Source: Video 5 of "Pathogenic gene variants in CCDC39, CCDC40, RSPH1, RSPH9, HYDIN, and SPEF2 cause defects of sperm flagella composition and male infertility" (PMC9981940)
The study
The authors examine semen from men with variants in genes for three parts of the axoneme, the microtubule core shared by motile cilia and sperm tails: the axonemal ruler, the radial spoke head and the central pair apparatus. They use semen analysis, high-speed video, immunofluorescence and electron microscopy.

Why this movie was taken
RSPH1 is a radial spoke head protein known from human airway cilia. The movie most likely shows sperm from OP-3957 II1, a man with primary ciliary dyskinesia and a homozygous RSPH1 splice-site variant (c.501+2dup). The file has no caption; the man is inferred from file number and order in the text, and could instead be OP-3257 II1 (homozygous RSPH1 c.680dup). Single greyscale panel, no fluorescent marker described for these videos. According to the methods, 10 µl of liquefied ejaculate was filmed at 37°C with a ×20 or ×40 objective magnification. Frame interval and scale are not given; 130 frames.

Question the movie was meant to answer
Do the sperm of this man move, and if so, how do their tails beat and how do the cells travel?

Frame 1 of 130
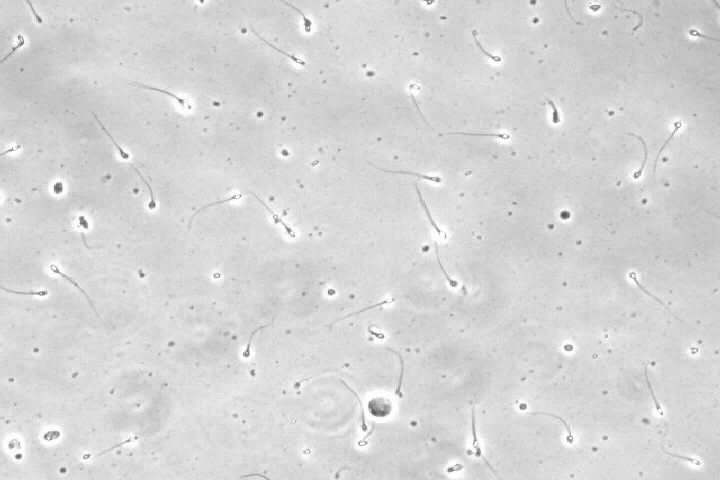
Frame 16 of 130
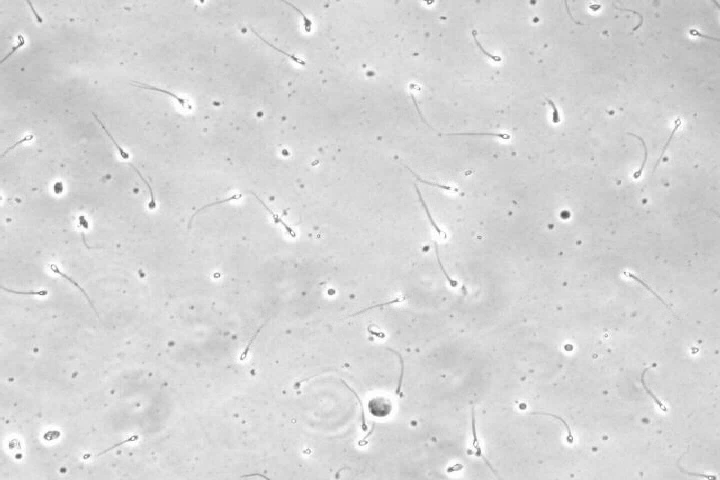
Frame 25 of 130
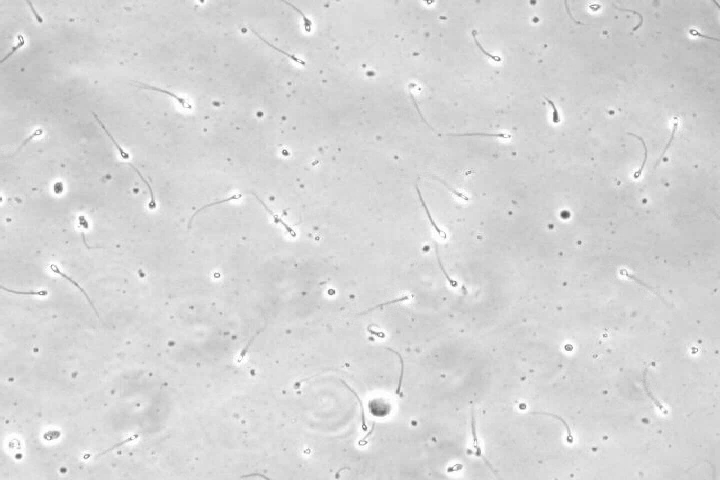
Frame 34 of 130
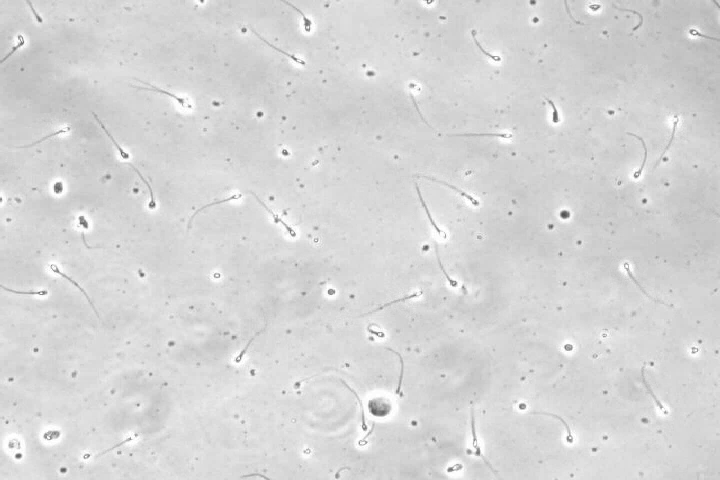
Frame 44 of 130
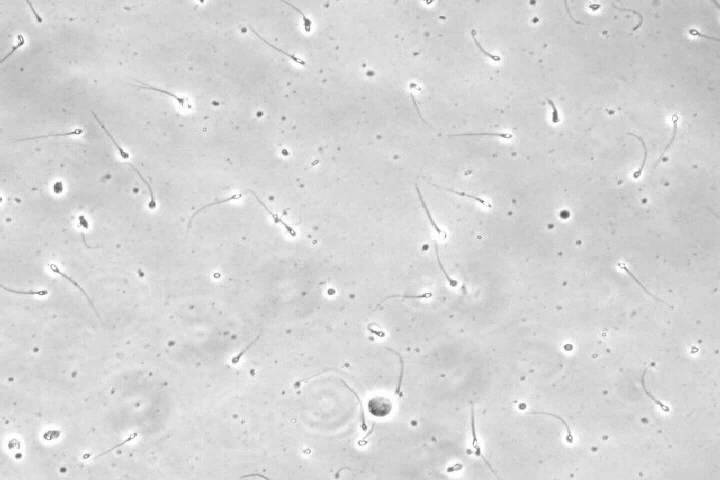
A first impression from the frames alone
Slow beaters gain more distance per visible tail cycle than the regular fast beater. The swimmer above the folded-tail cell goes through nearly 30 cycles to cover about two tail lengths, well under a tenth of a tail length per cycle. The lower creeper covers most of a tail length in only three to four visible cycles, and the upper one roughly a quarter of a tail length in one to two slow bows. Either slow, large bends are efficient per cycle, or the visible slow bowing is not the stroke that drives travel. A fast, small-amplitude beat that is blurred or aliased by the frame rate could be the real motor. If so, calling these axonemes slow would be wrong. Smooth change between sampled frames argues against aliasing but does not exclude it.

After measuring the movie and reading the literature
Two "slow" sperm also flick their tails fast
Both creeping sperm that seem to bow slowly also flick their tails every two to five frames, so saying they go further per beat may rest on counting the wrong cycle.

The first reader noticed that two creeping sperm cover more ground per visible tail cycle than a regular fast beater. Counted that way it is true for both creepers. The swimmer makes 28 cycles and travels 116 px, 4.2 px per cycle; the lower creeper gains about 13.5 px per slow bow and the upper 10-14 px.

What went against us comes first. In both creepers forward speed follows the rate of the slow bow (0.57, 0.47), not the size of the fast flicker (-0.14, -0.67). With two to four slow cycles that is weak, but it means the movie does not show that a hidden fast beat drives travel. True frequency and roll need high-speed film, and no control sperm was measured.

What is seen is that the slow bow is not the whole tail motion. Kymographs of both creepers show a fine zigzag riding on the bow, visible by eye as the tail alternates between shapes. Jitter is 0.5-0.64 px, against 0.17-0.18 px in the one smoothly moving control cell. It is shared by neighbouring tail points (0.86-0.89), unlike six still sperm (-0.16 to 0.38). In the upper creeper it peaks near one cycle per three frames and lags towards the tip, as a travelling beat should; in the lower creeper no stable frequency emerged. Were the flicker continuous, which is untested and looks doubtful in the upper creeper, advance would be about 0.5 and 0.8-1.8 px per fast cycle, below the swimmer. The per-cycle contrast therefore depends on which cycle is counted.

What the slow bow is remains inference. It is nearly in phase along the tail, and the lower creeper's head alternates between round and split-bright views, as if a bent tail were carried round by a slowly rolling cell. Rolling of asymmetric beaters is known in mouse sperm and simulation. But the expected doubling in head brightness appears in one of two cells, and stronger flicker at bow extremes is borderline in both. I put roll at about 0.5.

Video4, probably the other RSPH1 man, shows similar zigzags in several traced bands, unmeasured. The control was viewed only by eye, so nothing here can be assigned to RSPH1.

The source paper calls these sperm non-progressive or slow-progressive in the passages read, without sperm beat frequency or frame rate; Figs 4 and 5 show fixed cells. The modest lesson: in these two cells, slow travel does not establish a slow tail.

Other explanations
1. Slow large bends are truly more efficient per cycle: about 0.2. For: forward speed follows slow-bow rate in 2 of 2. Against: the bow is nearly standing along the tail, a poor propeller at low Reynolds number (established knowledge). G bows smoothly about 9 times for 14 px net, 1.6 px per cycle, but its tail tip may be held by debris.
2. The slow bow is a second genuine bending rhythm, or both motions drive travel: about 0.25. For: C's 24 deg tipward lag, speed correlation. Against: head appearance changes with the bow in C.
3. The slow bow is itself an alias: under 0.05. It varies smoothly over 35-40 frames with the flicker separate on top.
4. The flicker is tracking or compression noise: about 0.05. It is coherent along the tail, visible by eye and three times larger than in G (one cell). The still-cell floor alone would not exclude this.
5. The fast frequencies (A 0.215, B 0.33 cycles/frame) are folded: cannot be excluded without the frame interval. Tipward lag in A and B argues against a single fold.

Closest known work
Nearest: PMC4354980 (opened, passages). Mouse sperm roll at intervals tied to the flagellar beat, seen as transient light scatter from the head, so an asymmetric beat gives a straight average path. Same: roll plus asymmetric beat. Differs: mouse, filmed at 100 frames/s; here human RSPH1 sperm, a slow bow many fast cycles long, roll not proven. What is left as new: only that two RSPH1-variant sperm that look slow carry a fast flicker.
PMC11809349 (opened, passages): simulation; rotation keeps asymmetric beaters progressive and 2D views mislead.
PMC10729817 (opened, passages): rolling flat human heads give flashes of light.
PMC9178357 (listing only): frame-rate needs for cilia beat frequency.
PMC9257073 and PMC10721216 (listings only): RSPH4A and LRRC23 spoke-head defects with impaired sperm motility.

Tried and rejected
- First tracker lost A beside a stationary head; redone on background-subtracted frames.
- Ring-based tail angles jumped to debris in B and F; kymograph ridge tracing used instead. A and B at r45 remain contaminated.
- First phase analysis crashed, redone.
- One fast frequency for C: none stable.
- Fast amplitude predicts forward speed: came out negative, -0.14 and -0.67.
- Head brightness at twice the slow rate as a roll test: C yes, B no.
- Flicker stronger at bow extremes: borderline only.
- Still sperm as the only noise floor: rejected because compression can freeze static blocks; G added.
- Two Video4 trackers sat on static objects; no per-cycle numbers taken.

